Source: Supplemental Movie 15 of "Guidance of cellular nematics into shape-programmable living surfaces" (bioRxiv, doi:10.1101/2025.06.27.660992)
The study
The authors grow layers of elongated NIH-3T3 mouse fibroblasts on flat surfaces printed with fibronectin lines that set the direction in which cells align. This lets them place topological defects, points where the alignment is locally lost, at chosen positions. They measure forces in the attached layers and film what the layers do when released from the surface.

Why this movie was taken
It belongs to a series of elliptical layers with two defects, in which the distance between the defects is varied. This is the large-distance case. Adhesion is removed by digesting the extracellular matrix with collagenase; the paper describes treating such layers beforehand with Blebbistatin, which lowers cell contractility, though this movie's caption does not mention it. Single phase-contrast view with no fluorescent marker. The printed clock runs from 0 to 20 min over 42 frames; what event defines 0 min is not stated for this movie. Scale bar 250 µm.

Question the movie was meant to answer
What, if anything, happens to the outline, position and form of the cell layer during detachment, when, and in which parts of the layer?

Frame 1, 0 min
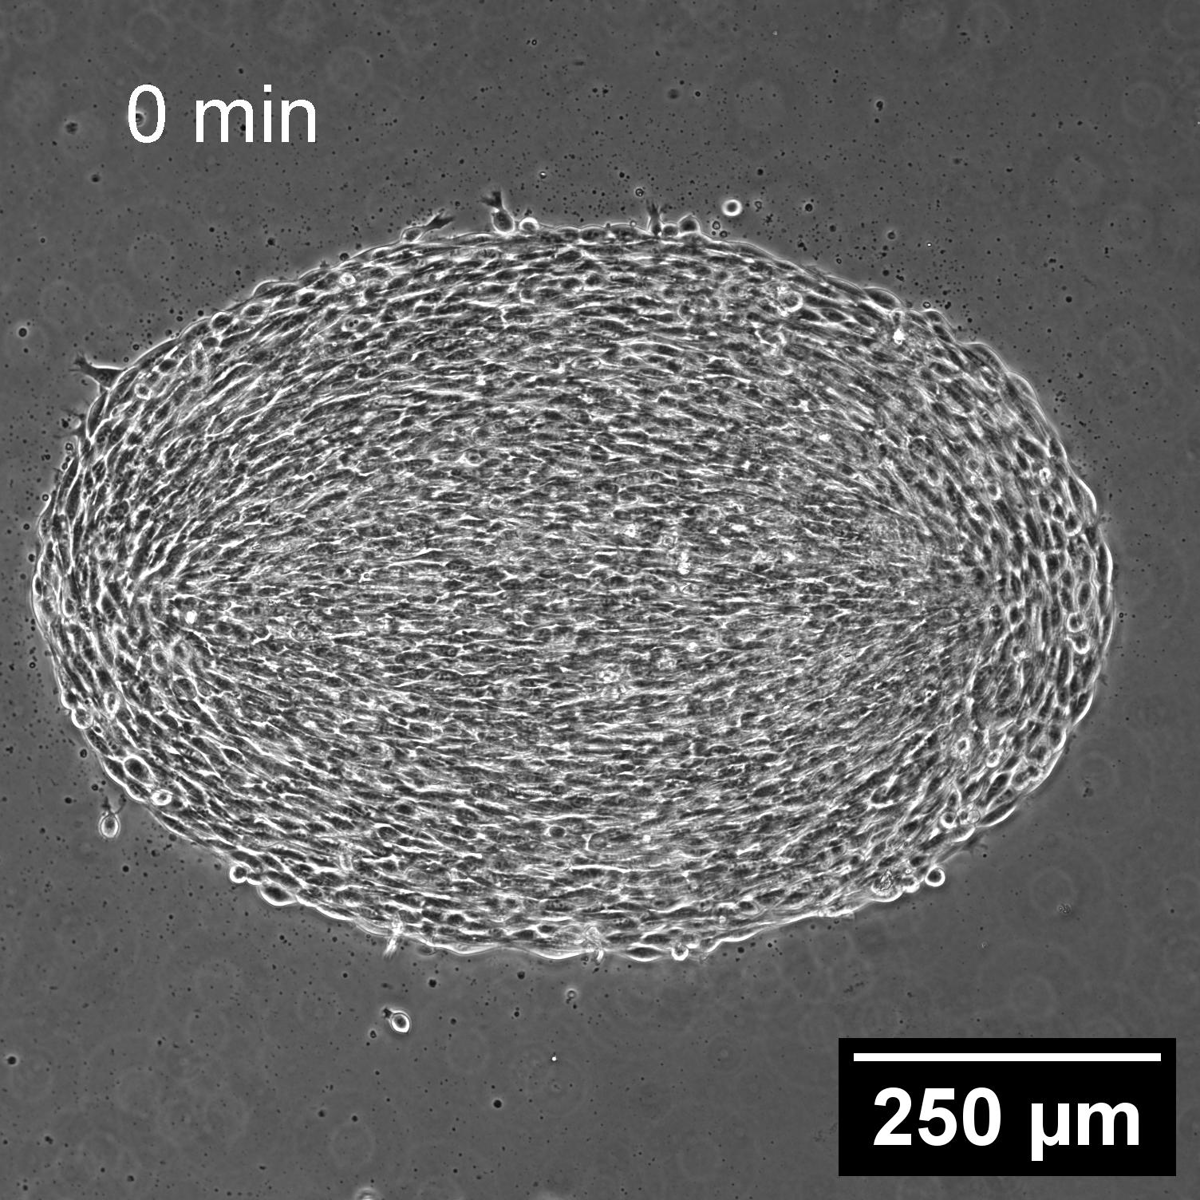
The fibroblasts form a dense, still-spread sheet, about 870 by 600 µm, in which each elongated cell takes its direction from the printed fibronectin lines and its neighbours. Across the middle they lie along the long axis; around both ends they turn to follow the rim. These directions meet in a comet-like pattern near each tip, consistent with two +1/2 defects roughly 650 µm apart.

In fibroblasts generally, actomyosin bundles along the cell's length generate tension, which integrins pass to fibronectin and the surface while cell–cell contacts and cell-made matrix carry it through the sheet. Cell alignment therefore probably sets the direction of pull, and at a defect the pulls cannot balance as they do in the uniform middle. Collagenase should cut the collagenous matrix helping to anchor the layer, so release tests whether this stored, patterned stress reshapes it. If Blebbistatin was used here, myosin pull would be weakened, at least initially.

For now, anchorage appears to hold: the outline is a smooth, continuous ellipse, and the interior cells remain elongated, without gaps or folds. A few rounded cells and short protrusions at the rim could mark early loosening or simply the ordinary state of edge cells; one frame cannot tell.

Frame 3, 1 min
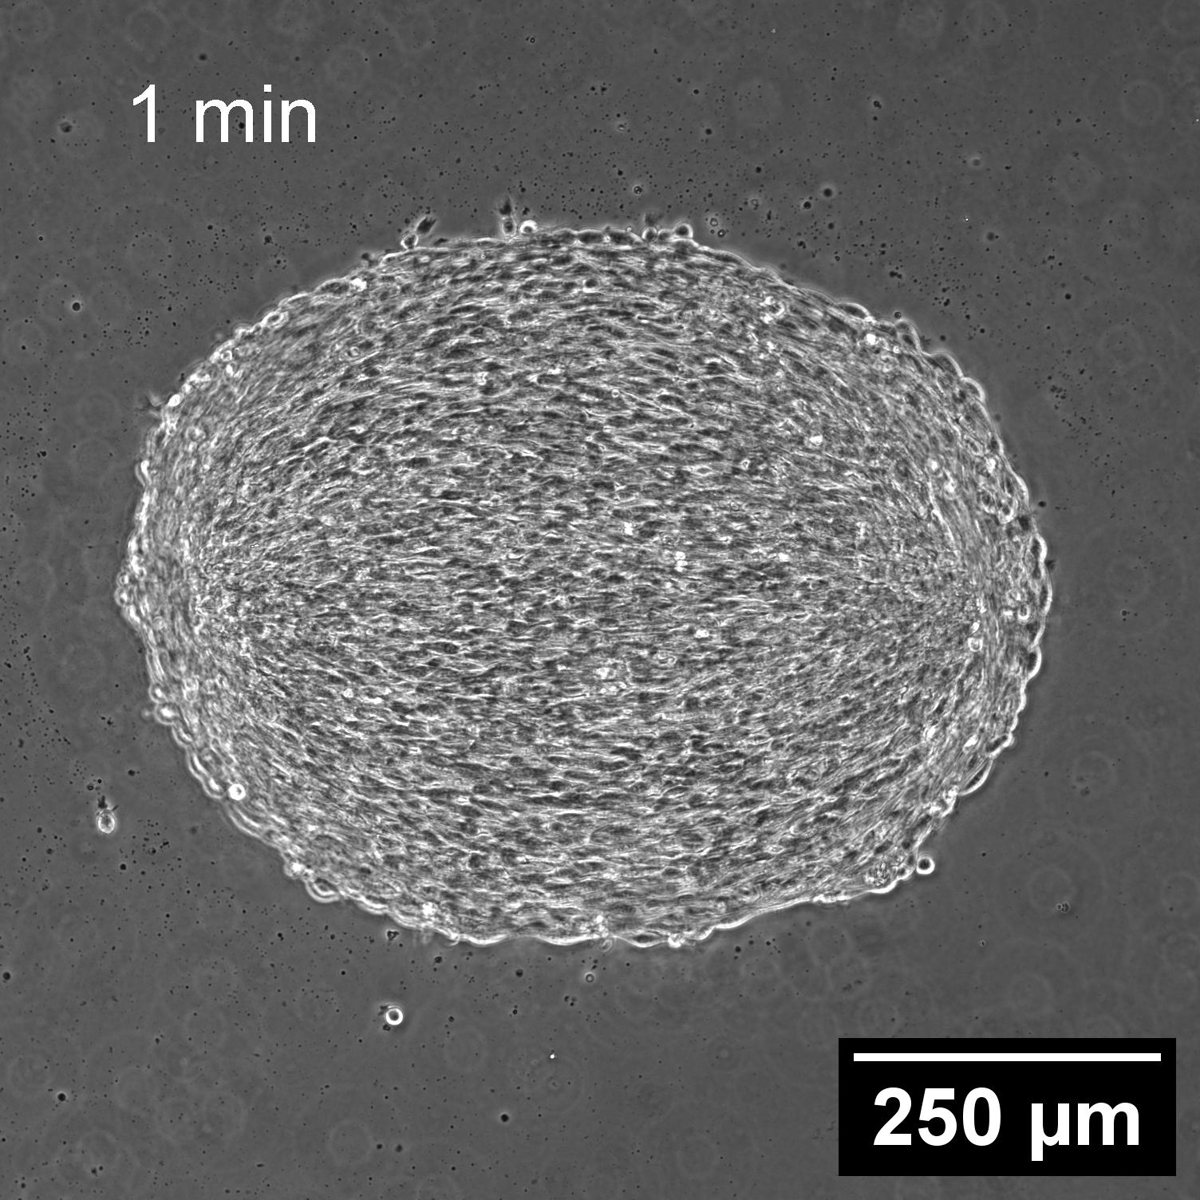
The sheet has begun to let go at its two tips and shorten along its long axis, while its long flanks and middle hold. Length falls from about 880 to 760 µm but width only by about 2%. Both tips retract toward the centre, one by about 70 µm and the other by about 50 µm, which rules out drift. Most of this happens late in the interval, suggesting that the remaining anchors at the tips give way abruptly.

The band of cells between each defect and its tip narrows and looks denser. Edge cells there round up, making the rim scalloped. Both comet patterns persist, so the cells stay connected and keep their order.

Tension along the lengthwise-aligned cells, plus hoop tension in cells curving around the tips, would favour this shortening. Collagenase could also simply have freed the tips first. If Blebbistatin was present, residual myosin pull or elastic recoil of cells and matrix may suffice.

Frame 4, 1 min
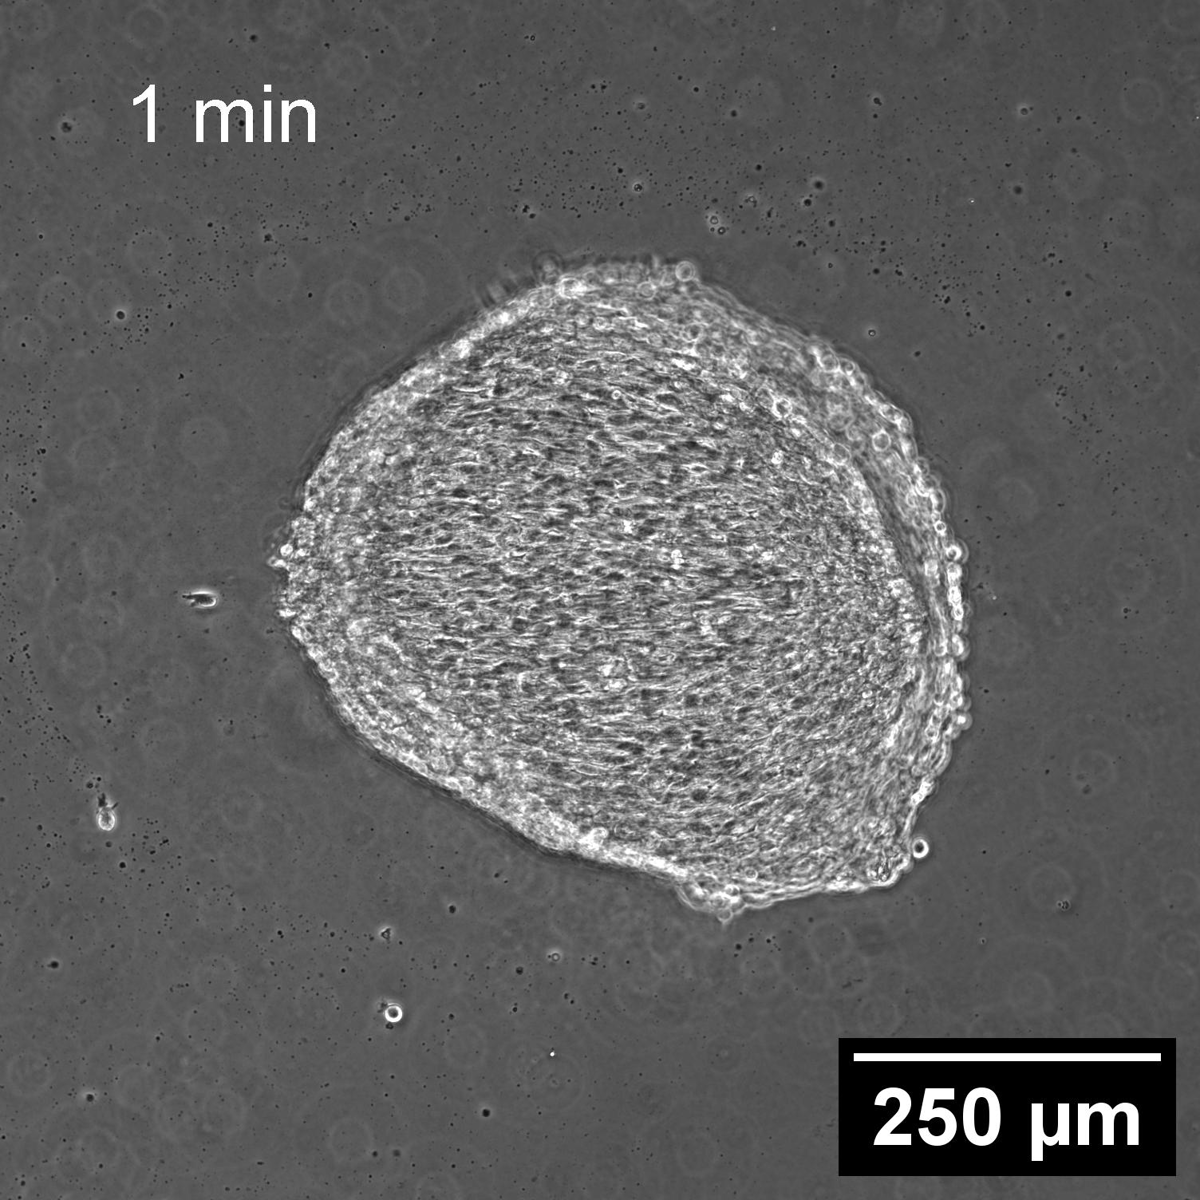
The release now spreads from the tips around much of the rim, and the sheet recoils inward unevenly, down to about 565 by 535 µm in roughly half a minute. One tip retracts about 130 µm and the other about 70 µm. Recognizable cells in the middle have hardly moved, so the centre is probably still anchored while the periphery collapses toward it. One lower corner by the slower tip also holds its place, and the margin beside it is drawn out into angles, as expected of tissue pulling on remaining anchors.

The rim becomes thick, dense and partly out of focus, and a crease separates it from the interior at the slower tip. The edge is therefore probably lifting or curling, so some of the shortening may be bending rather than in-plane contraction. Central cells stay aligned lengthwise; the comet at the faster tip is now hard to resolve within the compacted band. The sheet stays in one piece, so its cell contacts and matrix still transmit tension. Uneven digestion could explain the asymmetry.

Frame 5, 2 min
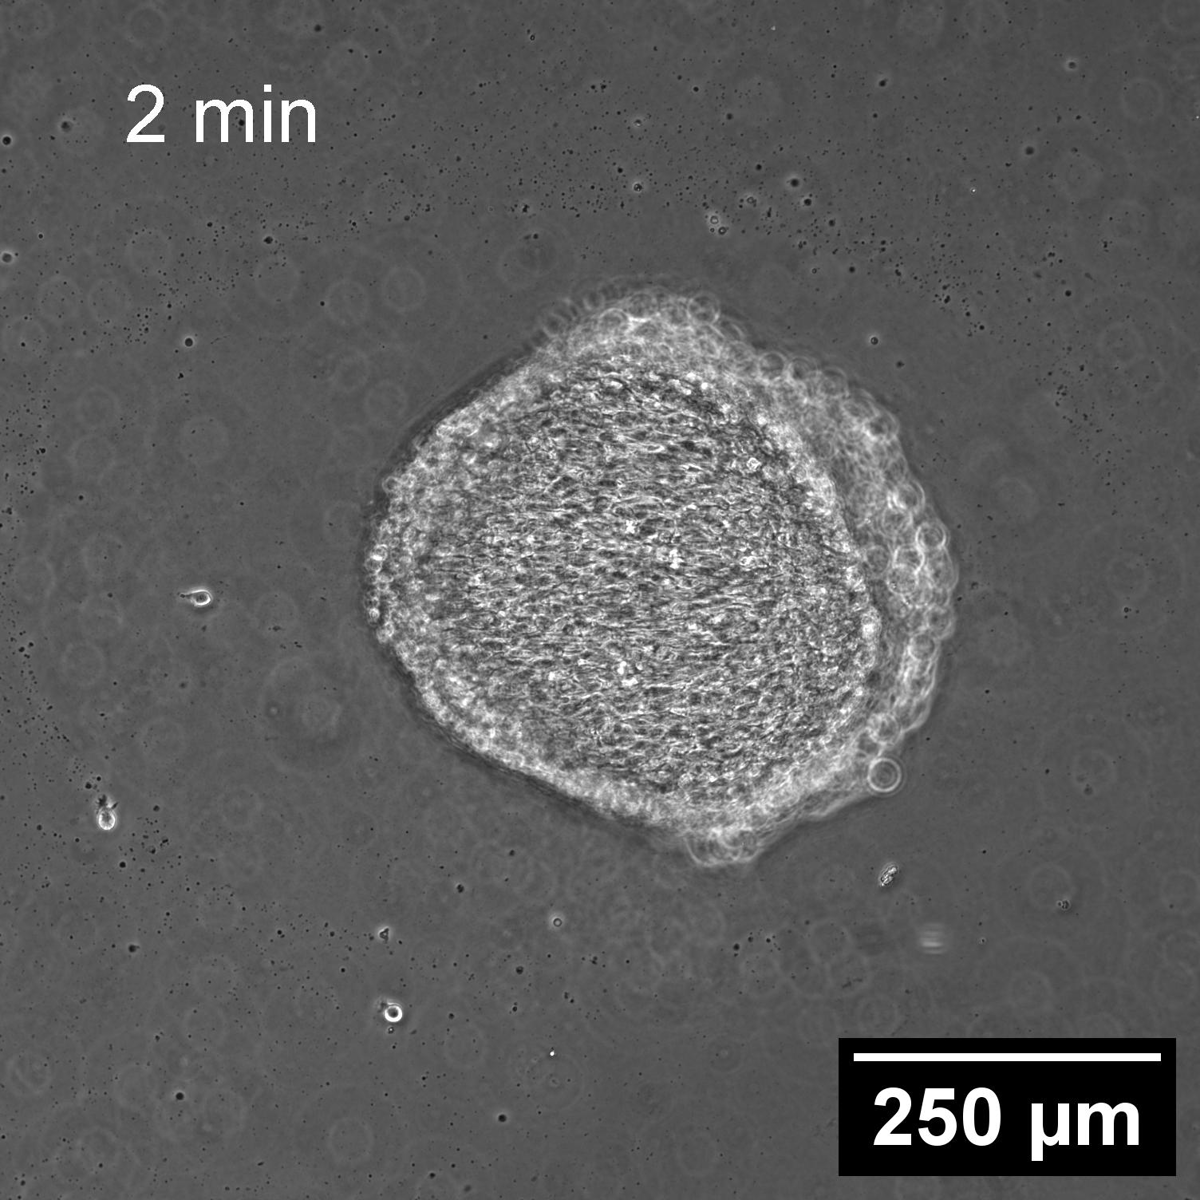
The sheet's rim is now folding out of plane while the last corner anchor gives way, turning a flat sheet into what is probably a shallow cup. The outline shrinks to about 480 by 470 µm, nearly round. The faster tip retracts about 70–80 µm more. The slower tip's outer edge moves only about 10 µm, yet the crease beside it shifts inward by roughly 45 µm, leaving a broad, blurred flap of rounded cells. This strengthens the curling idea and means the outline overstates in-plane contraction. Upward is the likely direction, since the substrate lies beneath.

The corner that held has recoiled, and where it sat a small clump of cells or residue stays behind on the surface. The sheet therefore seems to have torn off that anchor rather than lifted cleanly from it.

The middle hardly shifts as a whole, but it has begun to shorten along its cells: tissue there loses about 9% lengthwise in this half-minute and less than 1% crosswise. That is what tension carried along aligned cells predicts, and it suggests that the centre too is losing its grip on the surface. A tension difference through the sheet's thickness could drive the curling; residual myosin pull and matrix recoil remain indistinguishable here. The comets are no longer clear at either end.

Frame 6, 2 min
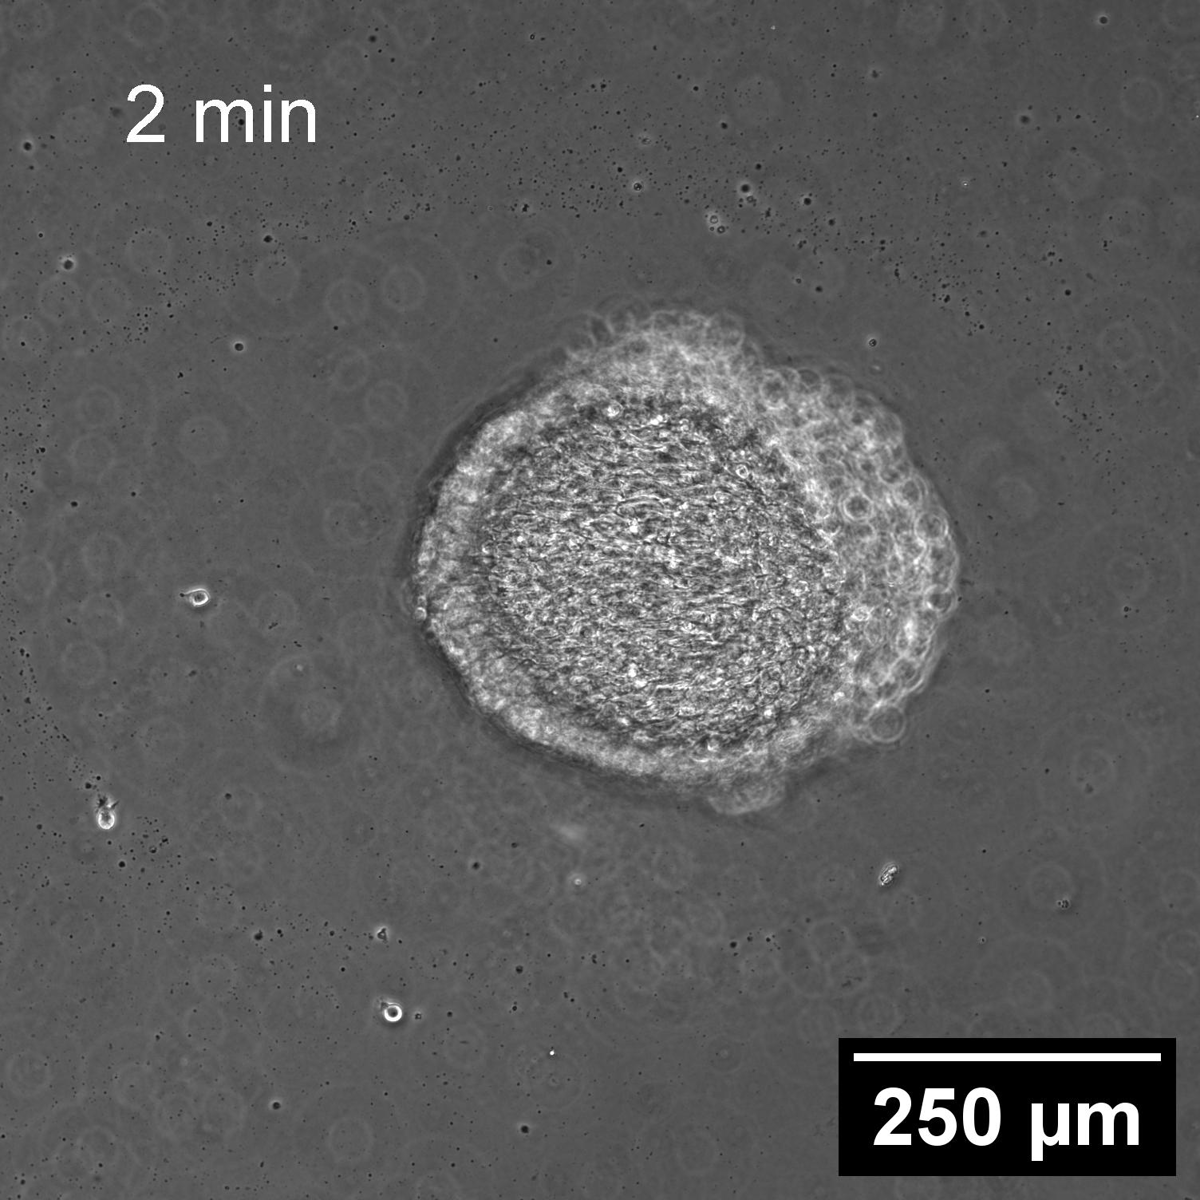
The sheet's lifted rim is now becoming a continuous wall, so the shallow cup deepens as more of the layer leaves the surface plane. The outline shrinks to about 440 by 410 µm, while the in-focus floor falls from roughly 360 to 290 µm across. At the slower tip, the outer edge hardly moves as the floor's boundary shifts inward. The flap of rounded cells therefore widens and its crease fades, suggesting a wall leaning outward. At the faster tip the edge retracts about another 40 µm and the rim forms a compact, probably steeper band. The former anchor corner has also pulled in by about 40 µm.

The centre shortens fastest now: tissue there loses about 12–13% of its length along the cells in half a minute, with no crosswise loss. Cells firmly fixed to the surface could not close up this much, so the centre has probably let go or slides; it stays in place because the sheet converges on it from both ends. The outline's large crosswise loss thus probably reflects flanks folding up rather than tissue narrowing. Whether residual myosin pull or elastic recoil drives the shortening and bending remains unresolved.

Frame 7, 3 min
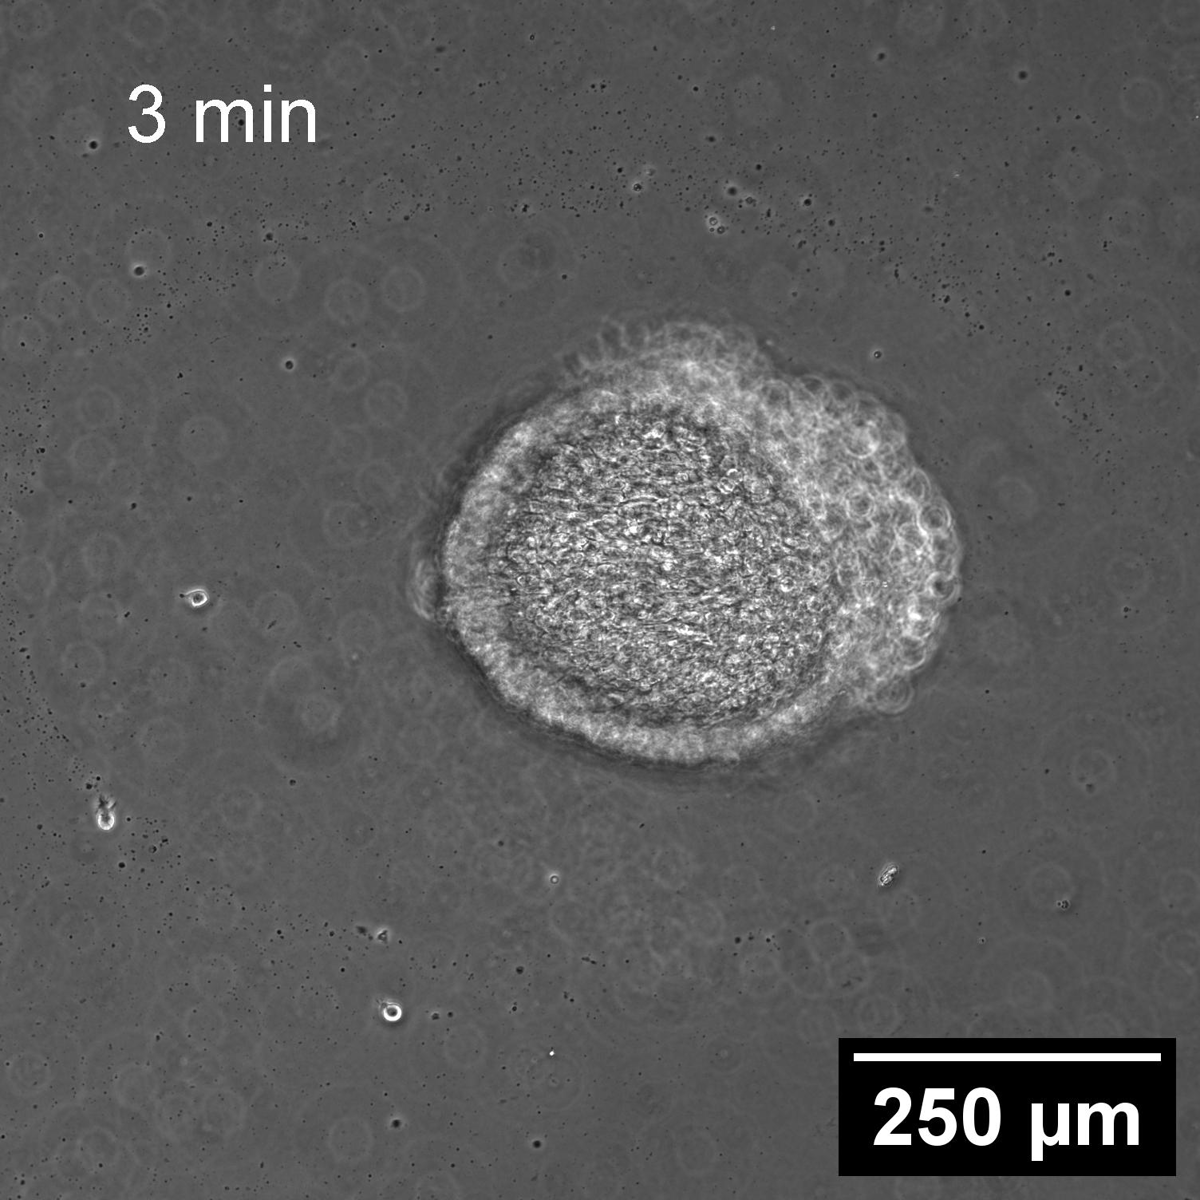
The sheet is still deepening into a cup, but more slowly, and its centre keeps shortening along the cells only. The outline shrinks to about 425 by 365 µm, leaving out a small blurred lobe that now protrudes beyond the faster tip. The in-focus floor falls by roughly 10 µm lengthwise and 25 µm crosswise.

These floor losses do not mirror what the tissue does. Central cells close up by about 10% lengthwise in this half-minute, while their crosswise spacing opens by 1–2%. The floor's crosswise loss is therefore probably flank tissue turning up into the wall, not narrowing of the floor itself. Shortening along the cells with a slight spread across them is what a contracting aligned tissue would do.

The faster tip's band moves in about 20 µm, and the former anchor corner's last lobe is drawn in. The slower tip's outer edge stays put, so its flap probably still leans outward. The new lobe may be wall tissue flaring out at another height.

Floor cells look shorter and grainier, though lengthwise order persists, weakened, in the middle. The tissue's own shortening would make them stubbier; rounding as matrix anchors are lost, or tilting out of focus, could add to it. The slowing suits relaxation of stored tension, without excluding continuing myosin pull.

